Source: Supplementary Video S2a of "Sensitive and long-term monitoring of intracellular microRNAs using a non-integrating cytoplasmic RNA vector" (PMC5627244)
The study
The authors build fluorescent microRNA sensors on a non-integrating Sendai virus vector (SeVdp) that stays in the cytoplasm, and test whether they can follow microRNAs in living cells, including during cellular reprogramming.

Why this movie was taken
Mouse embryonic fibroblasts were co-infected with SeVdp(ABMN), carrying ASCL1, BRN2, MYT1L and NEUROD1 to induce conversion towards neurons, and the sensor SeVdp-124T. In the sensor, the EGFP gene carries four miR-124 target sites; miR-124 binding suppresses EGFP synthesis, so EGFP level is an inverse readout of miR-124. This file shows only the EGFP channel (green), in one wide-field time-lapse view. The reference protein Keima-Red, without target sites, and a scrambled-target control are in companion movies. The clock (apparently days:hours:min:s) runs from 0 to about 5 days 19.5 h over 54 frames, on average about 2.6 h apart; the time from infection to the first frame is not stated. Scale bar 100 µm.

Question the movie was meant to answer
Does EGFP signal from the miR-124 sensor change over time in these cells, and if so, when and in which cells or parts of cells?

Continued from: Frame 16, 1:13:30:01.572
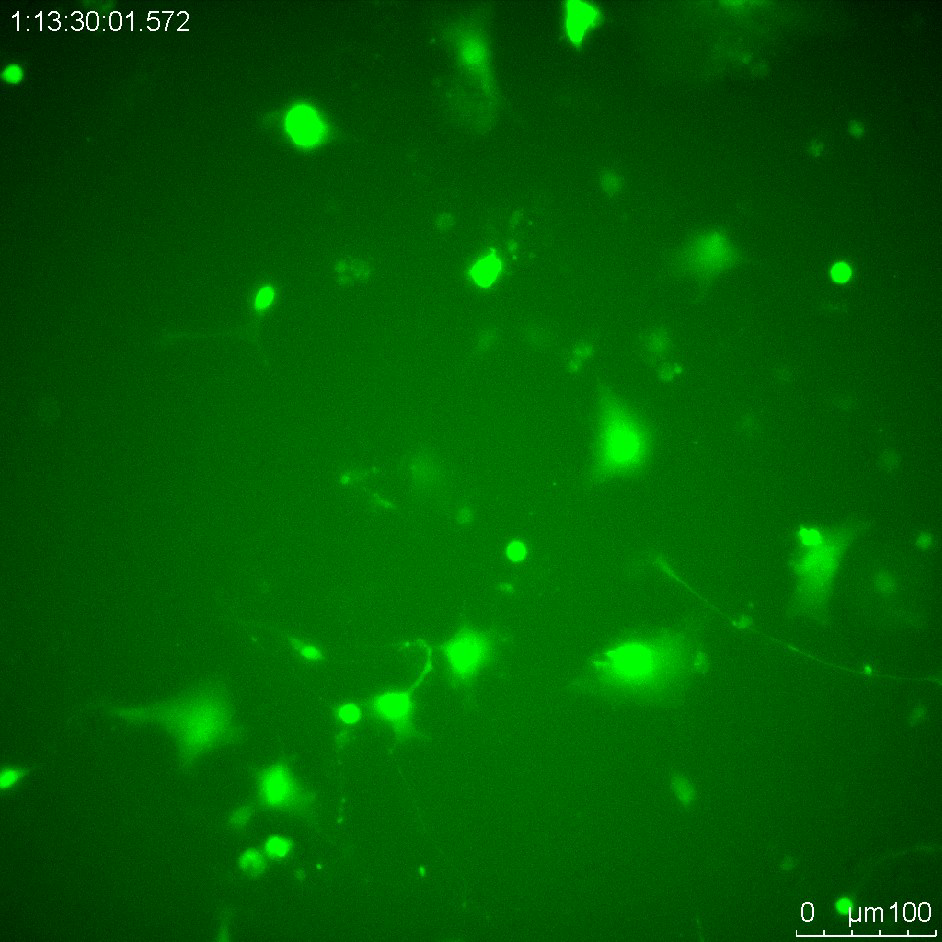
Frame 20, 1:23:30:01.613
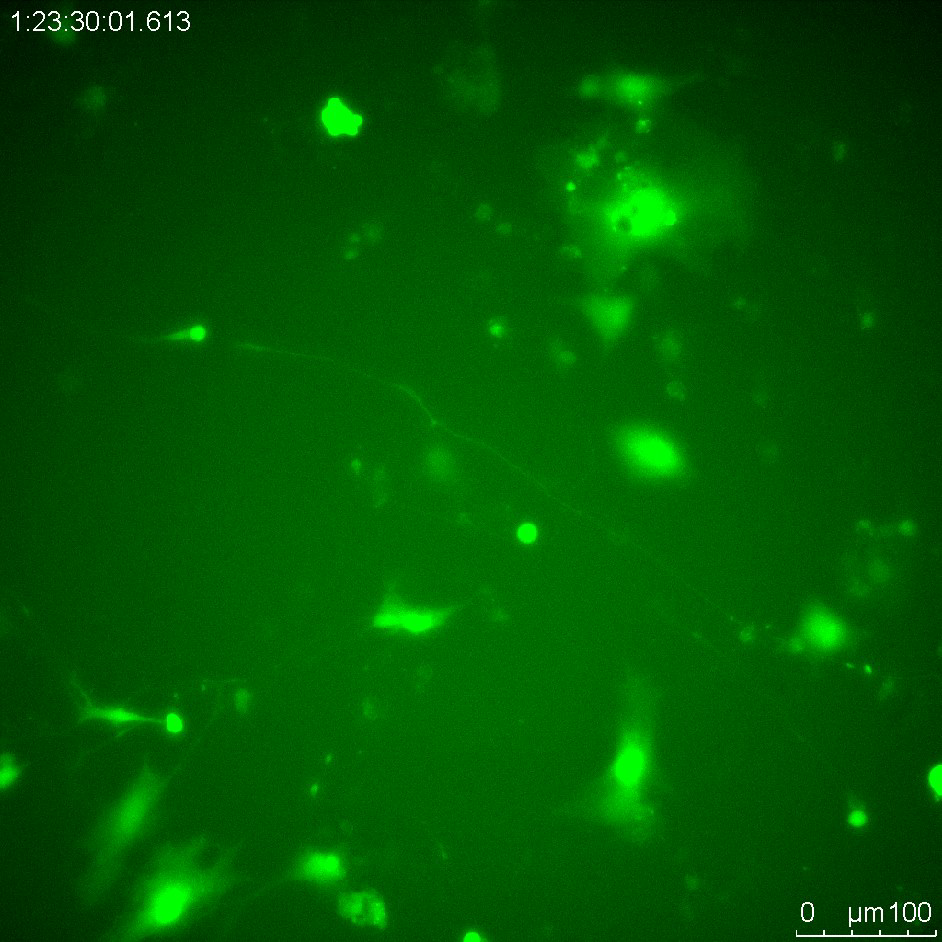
The long process from beyond the right edge keeps growing, strengthening the case for axon-like outgrowth. Its tip advances about 130 µm by 40:00 and 80 µm by 42:30, stalls until 45:00, then covers another 140 µm, leaving over 400 µm visible and a kink near the pause site. Stop-and-go advance suits a growth cone, where actin probes and grips the substrate and microtubules extend behind. During the stall the distal shaft is thicker, perhaps because material accumulates or tension relaxes. Its cell body remains out of view.

Two cells now show such outgrowth with their bodies in view. The small upper-left cell's process reaches about 120 µm by 40:00 and passes the left edge by 42:30, its body shifting the same way. The small lower-right cell has a short forked process at 42:30, about 100 µm at 45:00 and roughly 220 µm at 47:30, thin and aimed towards the first process. Both bodies stay bright, so neurite-like growth comes before any visible repression, as expected with stable EGFP. The hooked process is gone by 40:00, so not every process lasts.

A broad, vacuolated fibroblast-like cell crawls in from the top. The upper-central round cell stays bright through 45:00, but by 47:30 is a small body dim in EGFP and still bright in the companion Keima-Red view, so it is probably dying, not silenced.

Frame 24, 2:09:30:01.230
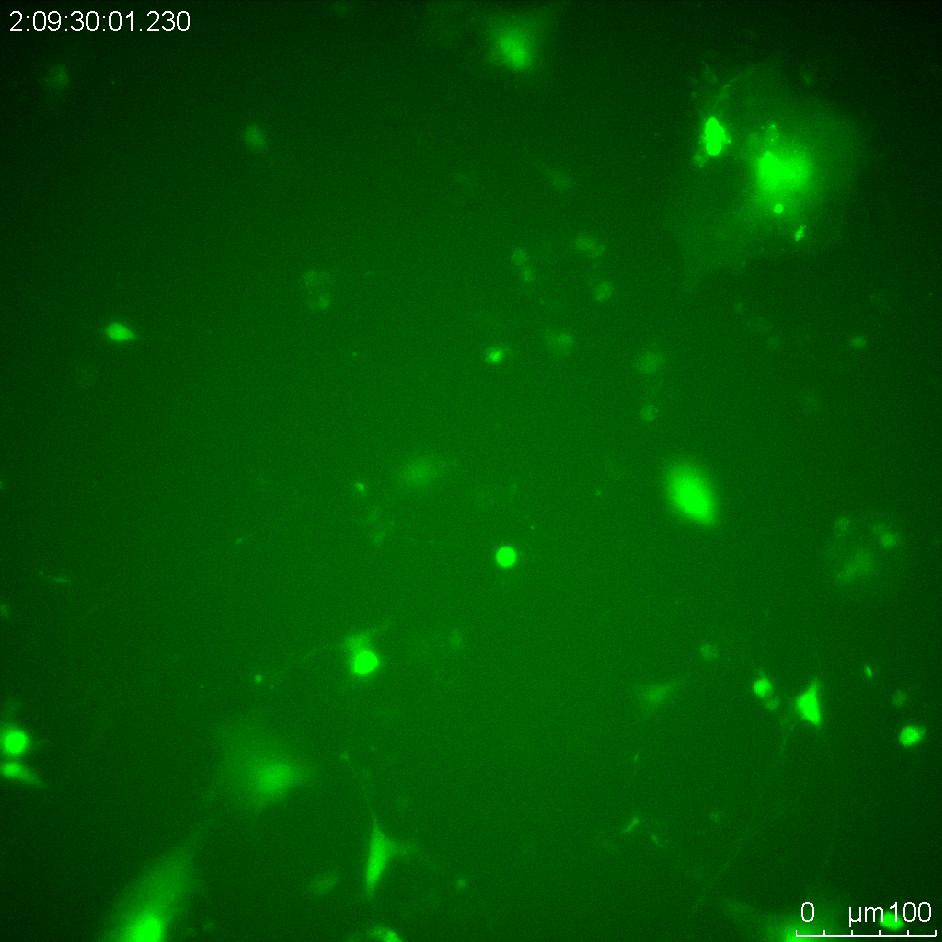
The long axon-like process grows once more, then breaks down. By 50:00 its tip has gone about 100 µm further, but the shaft is faint and uneven, with a small branched web near the centre. It is beaded by 52:30, a line of separate specks by 55:00 and essentially gone by 57:30. The companion Keima-Red view shows the same specks at 55:00, so the process really fragmented and did not just lose EGFP. That fits degeneration, probably after loss of microtubule support, injury or death of the unseen cell body. A neighbouring process stays continuous in Keima-Red through 57:30 while its EGFP is barely detectable, so outgrowth continues beyond what the sensor shows.

The lower-right cell with the long process is gone from its place by 52:30, when a similar body lies about 80 µm along that process; its soma has probably moved forward. Nearby, a hazy cell becomes compact and angular, then by 57:30 trails fine processes, one about 150 µm long, its body still bright.

The large vacuolated cell crawls rightward on a broad, thin lamella, dim because it is flat. Its spindle-shaped neighbour contracts by 55:00 and brightens, again suggesting thickness. The bright lobed upper cell first smooths, then by 52:30 is a dim body still bright in Keima-Red, probably dying without lysis.

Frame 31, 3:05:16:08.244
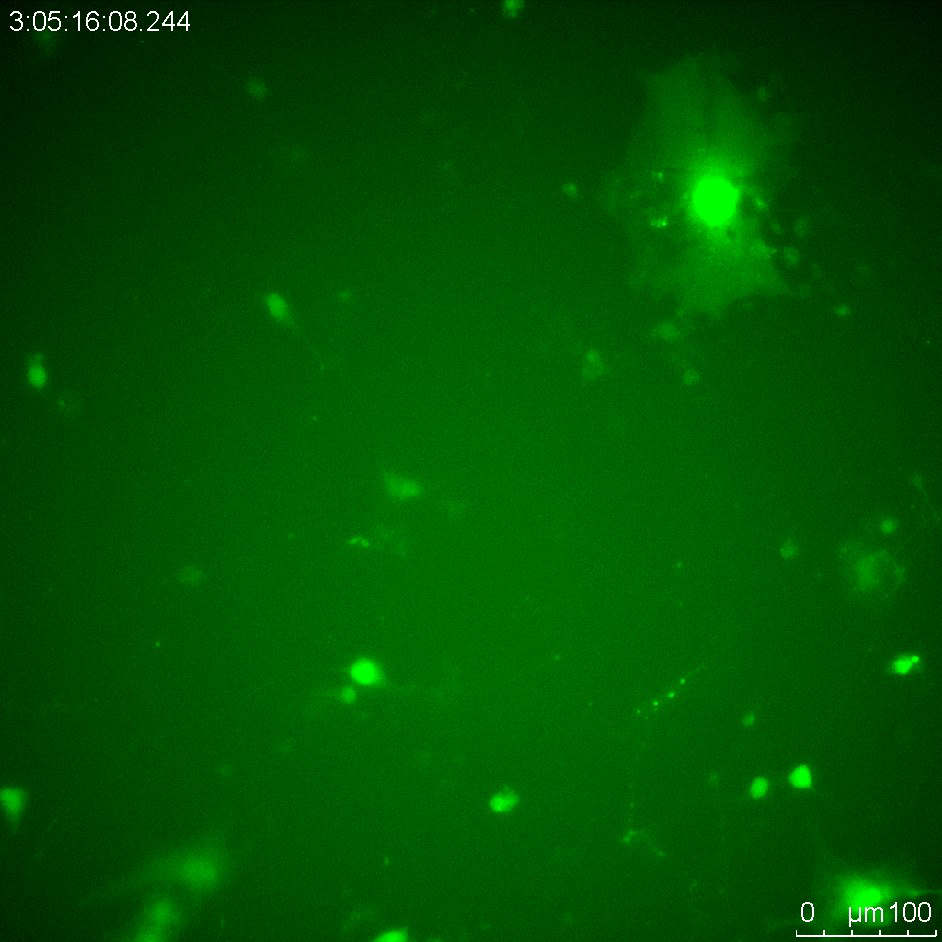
A network of thin processes is growing that the sensor barely reports. The companion Keima-Red view of the same field shows traceable processes increasing from about 400 to 1,300 µm in total, partly through sharper focus, while almost none stand out in EGFP. Relative to Keima-Red, EGFP on them halves, from about 0.22 to 0.11; the scrambled-target culture falls only from about 0.55 to 0.38. This is the first target-dependent loss, as miR-124 repression in neurite-bearing cells would give.

Cell bodies lag: several still make or hold strong EGFP. The bright oval cell right of centre rounds up by 65 h and is absent from both channels by 70 h, so it was lost or moved away. The small central round cell lost its EGFP by 60 h but left a Keima-Red-bright body, probably a dying cell.

The large vacuolated cell meets its compact neighbour and by 62 h they cannot be told apart, through overlap or engulfment. By 77 h a saturated round mass sits on the still-spread lamella. The lower-right cell stays compact and bright; its fine processes fade from EGFP, although Keima-Red still shows thin processes at or crossing its body. Nearby, a dim spindle draws out into a thin strand, then breaks into beads in both channels, a degenerating process. The lower-central cell dims while stretched, then rounds and brightens, again favouring thickness.

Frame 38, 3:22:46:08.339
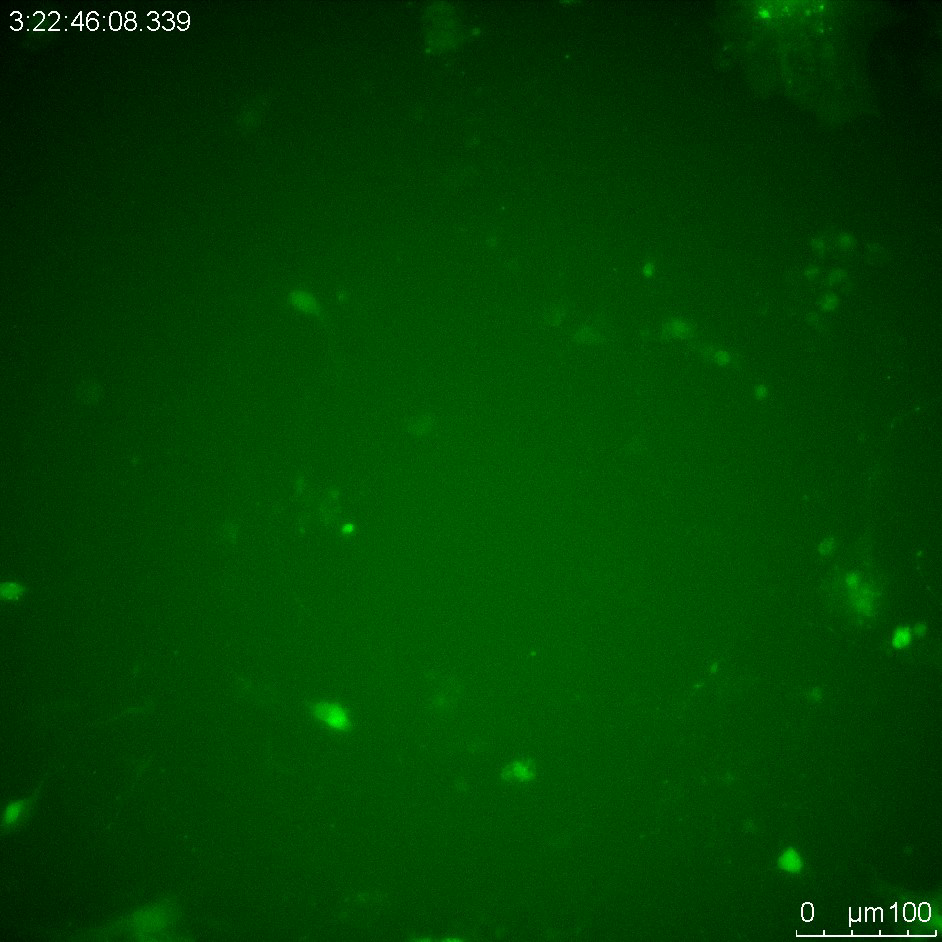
Several surviving cell bodies now lose sensor EGFP slowly, in place, without losing Keima-Red. Over 17.5 h the small cell below the lower-central one falls by about a third and the lower-right compact cell by at least a fifth, though it still looks bright; the lower-central cell leaves saturation and elongates. All three remain saturated in the companion Keima-Red view, so simple loss of the cell or of all its protein does not explain the fall, although clipping could hide a modest decline. Gradual loss fits stable EGFP whose synthesis has dropped, as miR-124 would cause; ill health could contribute.

The large vacuolated cell crawls up out of the field at roughly 10 µm per hour, carrying its saturated body with it. Only the rear lamella and bright granules remain in view, so its lost signal is migration, not repression. A cluster of small, dim bodies stays behind, probably debris.

One of the paired lower-right cells loses its EGFP by 87 h but leaves a Keima-Red body, again a probable dying cell. The dim central cell breaks into granular remnants. Near the right edge, a bright cell extends a process of about 250 µm by 85 h. Its EGFP nearly vanishes by 90 h, yet Keima-Red shows it still continuous, so the neurite persists and only its sensor signal has gone.

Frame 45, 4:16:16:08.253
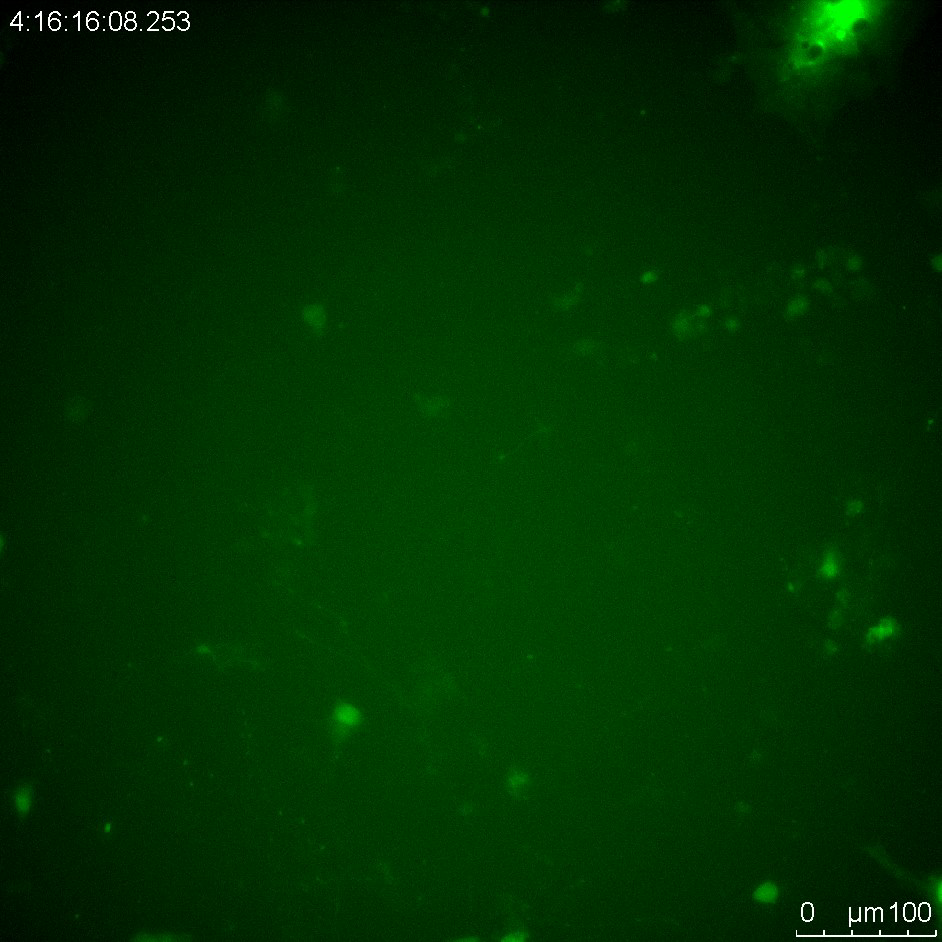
EGFP keeps falling in cells that stay in view and keep saturated Keima-Red. The small cell below the lower-central one halves and becomes granular, while the lower-central cell, triangular and then rounded with a short tail, and the lower-right compact cell each lose about a third. The background haze falls too, but the scrambled-target culture, imaged on the same schedule, keeps many bright cells, so bleaching alone does not explain this. Repression by miR-124 is the likelier cause in the smoother cells; granularity in the smallest suggests ill health as well. The thin processes that Keima-Red reveals across the field carry hardly any EGFP, about a tenth of their Keima-Red signal against about a third in the scrambled-target culture.

The large vacuolated cell returns, which confirms that its earlier disappearance was migration. Only its faint lamella shows through about 107 h; then it crawls back in, and by 112 h its body is saturated around EGFP-free vacuoles. It still holds abundant sensor protein, so strong, complete repression there is unlikely.

In the right-hand cluster, the hazy cell gives way to several separate bodies from about 102 h, probably by fragmentation, although overlapping cells could be dispersing. The lower-left spindle shortens and dims. A bright cell at the lower-right edge now holds a process at least 55 µm long, again neurite-like without evident silencing.

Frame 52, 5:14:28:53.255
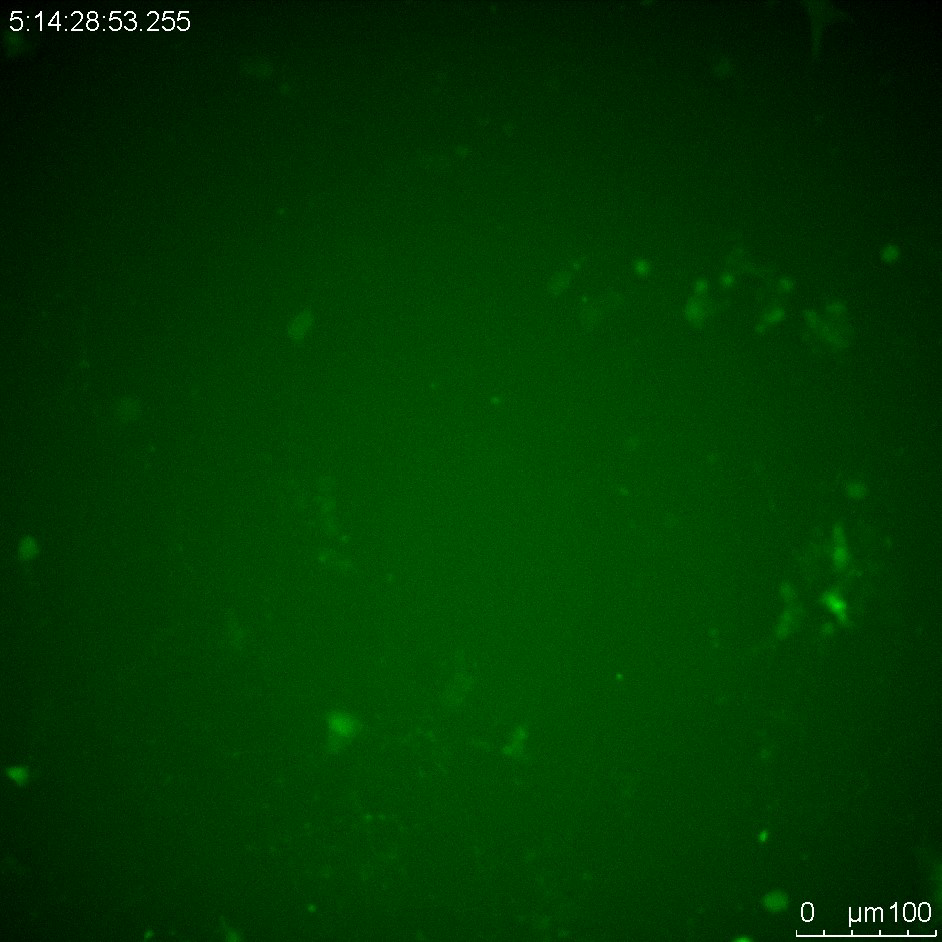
Sensor EGFP goes on falling slowly in cells that stay in place and keep strong Keima-Red, the pattern expected when a stable protein is no longer replaced. Between 112 and 134 h the lower-right compact cell and the lower-central cell, still attached and roughly triangular, each lose about a third of their EGFP. The lower-right cell has no sudden drop in this interval. The fall is cell-specific: the brightest cell of the right-hand cluster and the cell at the lower-left edge do not decline. miR-124 is the likeliest cause, because bright cells remain in the scrambled-target culture, but ill health or weaker vector expression cannot be excluded for each cell.

The companion Keima-Red view shows dense neurite-like processes around the lower-central cell and across the lower field, almost invisible in EGFP, so the sparse EGFP picture does not mean that conversion has failed.

The last strongly saturated cell, the vacuolated one, crawls out at the top by about 117 h, so its signal is again lost to migration. The edge cell with the neurite-like process also leaves view. In the right-hand cluster, a lobed cell moves about 40 µm towards its neighbour and that neighbour elongates, so some cells remain motile and retain EGFP. The small lower cell turns more irregular and granular, as if degenerating.

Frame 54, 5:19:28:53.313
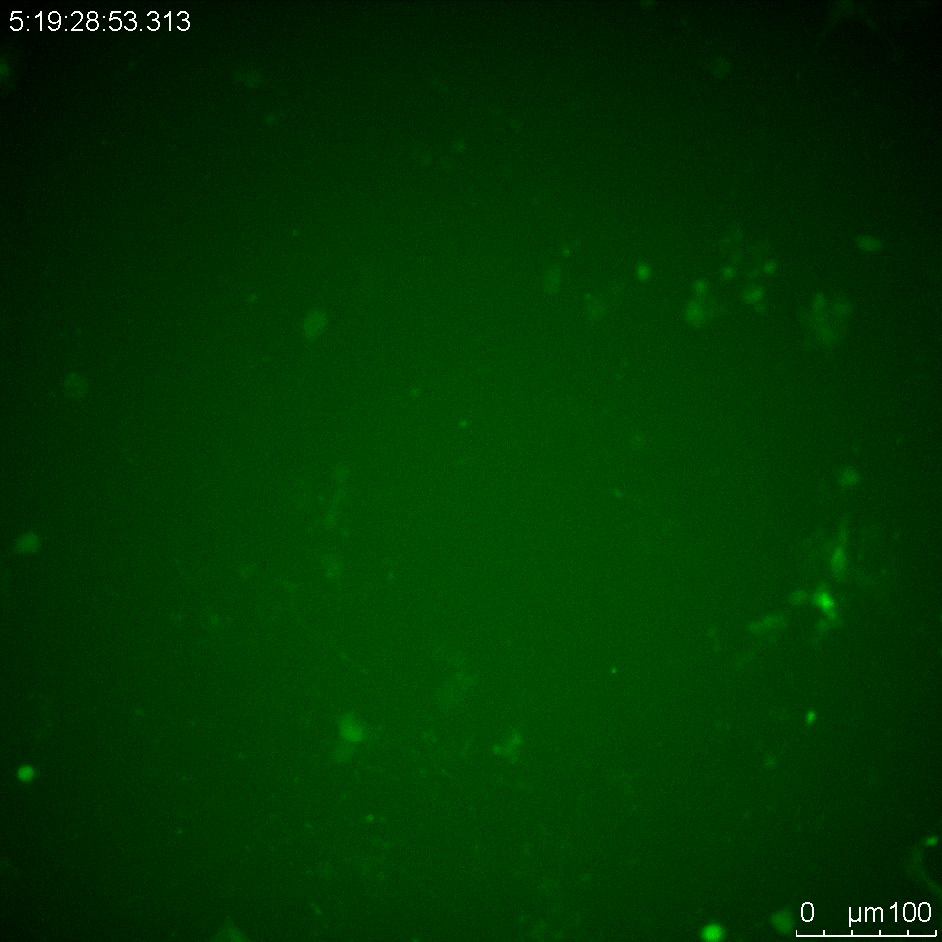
The surviving cells still move and reshape, and sensor EGFP continues its slow, uneven fall over these five hours. The lower-central cell becomes more two-lobed and loses nearly a fifth of its peak EGFP, and the lower-right cell about as much, whereas the brightest cell in the right-hand cluster holds steady. All stay saturated in the companion Keima-Red view.

In the right-hand cluster, a dim neighbour swings away from the brightest cell and stretches obliquely, mostly within the first 2.5 h, while the bright cell stays in place. The cell at the lower-left edge rounds up and brightens, again favouring thickness. A bright round cell moves in from the bottom edge, so some cells still hold abundant EGFP, whereas the vacuolated cell's trailing edge has nearly left at the top.

The EGFP view ends nearly empty, but Keima-Red shows about 2,800 µm of neurite-like processes still there, with EGFP only about a tenth as strong. Processes in the scrambled-target culture carry nearly half. Loss of sensor EGFP in this surviving network therefore depends on the miR-124 sites, while losses from dying and migrating cells do not.

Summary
Mouse fibroblasts carry two cytoplasmic Sendai vectors: one makes four neurogenic transcription factors, the other EGFP whose mRNA miR-124 would silence. Since EGFP is stable, repression should appear as slow dimming in intact cells. Through the first two days most intact cells kept strong, often saturated EGFP while they crawled, rounded, re-spread and lost processes. Many bright round cells lost EGFP within 2.5 h, yet several kept a compact body bright in the companion Keima-Red view, so they were probably dying and had neither burst nor been silenced. One axon-like process entered at about 35 h, passed 400 µm by 47.5 h, and fragmented by 57.5 h; two small cells with bright bodies in view grew long processes at the same time. From about 70 h Keima-Red shows a spreading network of thin processes that is nearly invisible in EGFP. Cell bodies followed more slowly: several survivors lost about two thirds of their EGFP between about 85 and 139.5 h while Keima-Red stayed saturated. A large vacuolated cell left, returned still bright by 112 h, and left again by 117 h.

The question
Yes, EGFP changes, in two ways. First, bright cells become scarcer from the start through death, loss and migration. Abrupt EGFP loss with Keima-Red retained was as frequent per bright cell in the scrambled-target control (about 4% per frame interval in each), so it is not miR-124. Second, there is a slow, target-dependent loss. In the cells with the highest EGFP relative to Keima-Red (90th percentile), the ratio falls from 0.83 to 0.25 with the sensor, but only from 1.02 to 0.78 in the control. On thin processes of equal Keima-Red strength it falls from about 0.25 near 50 h to about 0.1 from 70 h onwards, against about 0.3–0.5 in the control over the same later period. Processes lose EGFP first and most visibly; some cell bodies fade gradually, with halving times of roughly 24–34 h, and others stay bright. This supports miR-124 repression in converting cells. Limits: one field per condition, saturation in both channels early on and in Keima-Red throughout, no direct miR-124 measurement, and ill health in some cells. Dimming while flattening often reversed on rounding, so it reflected thickness.

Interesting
First, the neurite network persists in Keima-Red while EGFP is lost from it, so the near-empty EGFP field does not mean failed conversion. I am confident of the difference, less of neuronal identity. TUBB3 and tau staining, with in situ detection of miR-124 in the same cells, would test it.

Second, bright cells often lose EGFP within hours but keep Keima-Red in a shrunken body, with or without miR-124 sites. Acidification during death or engulfment could quench EGFP, since GFP is quenched at low pH [PMC11864615] and Keima is acid-stable [PMC7279612]. I think death is likely, acidification only plausible. A caspase reporter, a pH dye and a membrane-impermeant dye would distinguish these from lysis, and such bodies should be excluded before EGFP/Keima-Red is read as miR-124.

Third, the large vacuolated cell merged visually with a compact neighbour by 62 h, later carried a saturated round mass, and stayed motile and bright past 100 h. Engulfment or overlap is likelier than virus-driven fusion, because the vector lacks the fusion gene [PMC3504922]; this survivor may resist conversion. Mixing differently labelled cells, with confocal imaging and nuclear and lysosomal markers, would distinguish them.

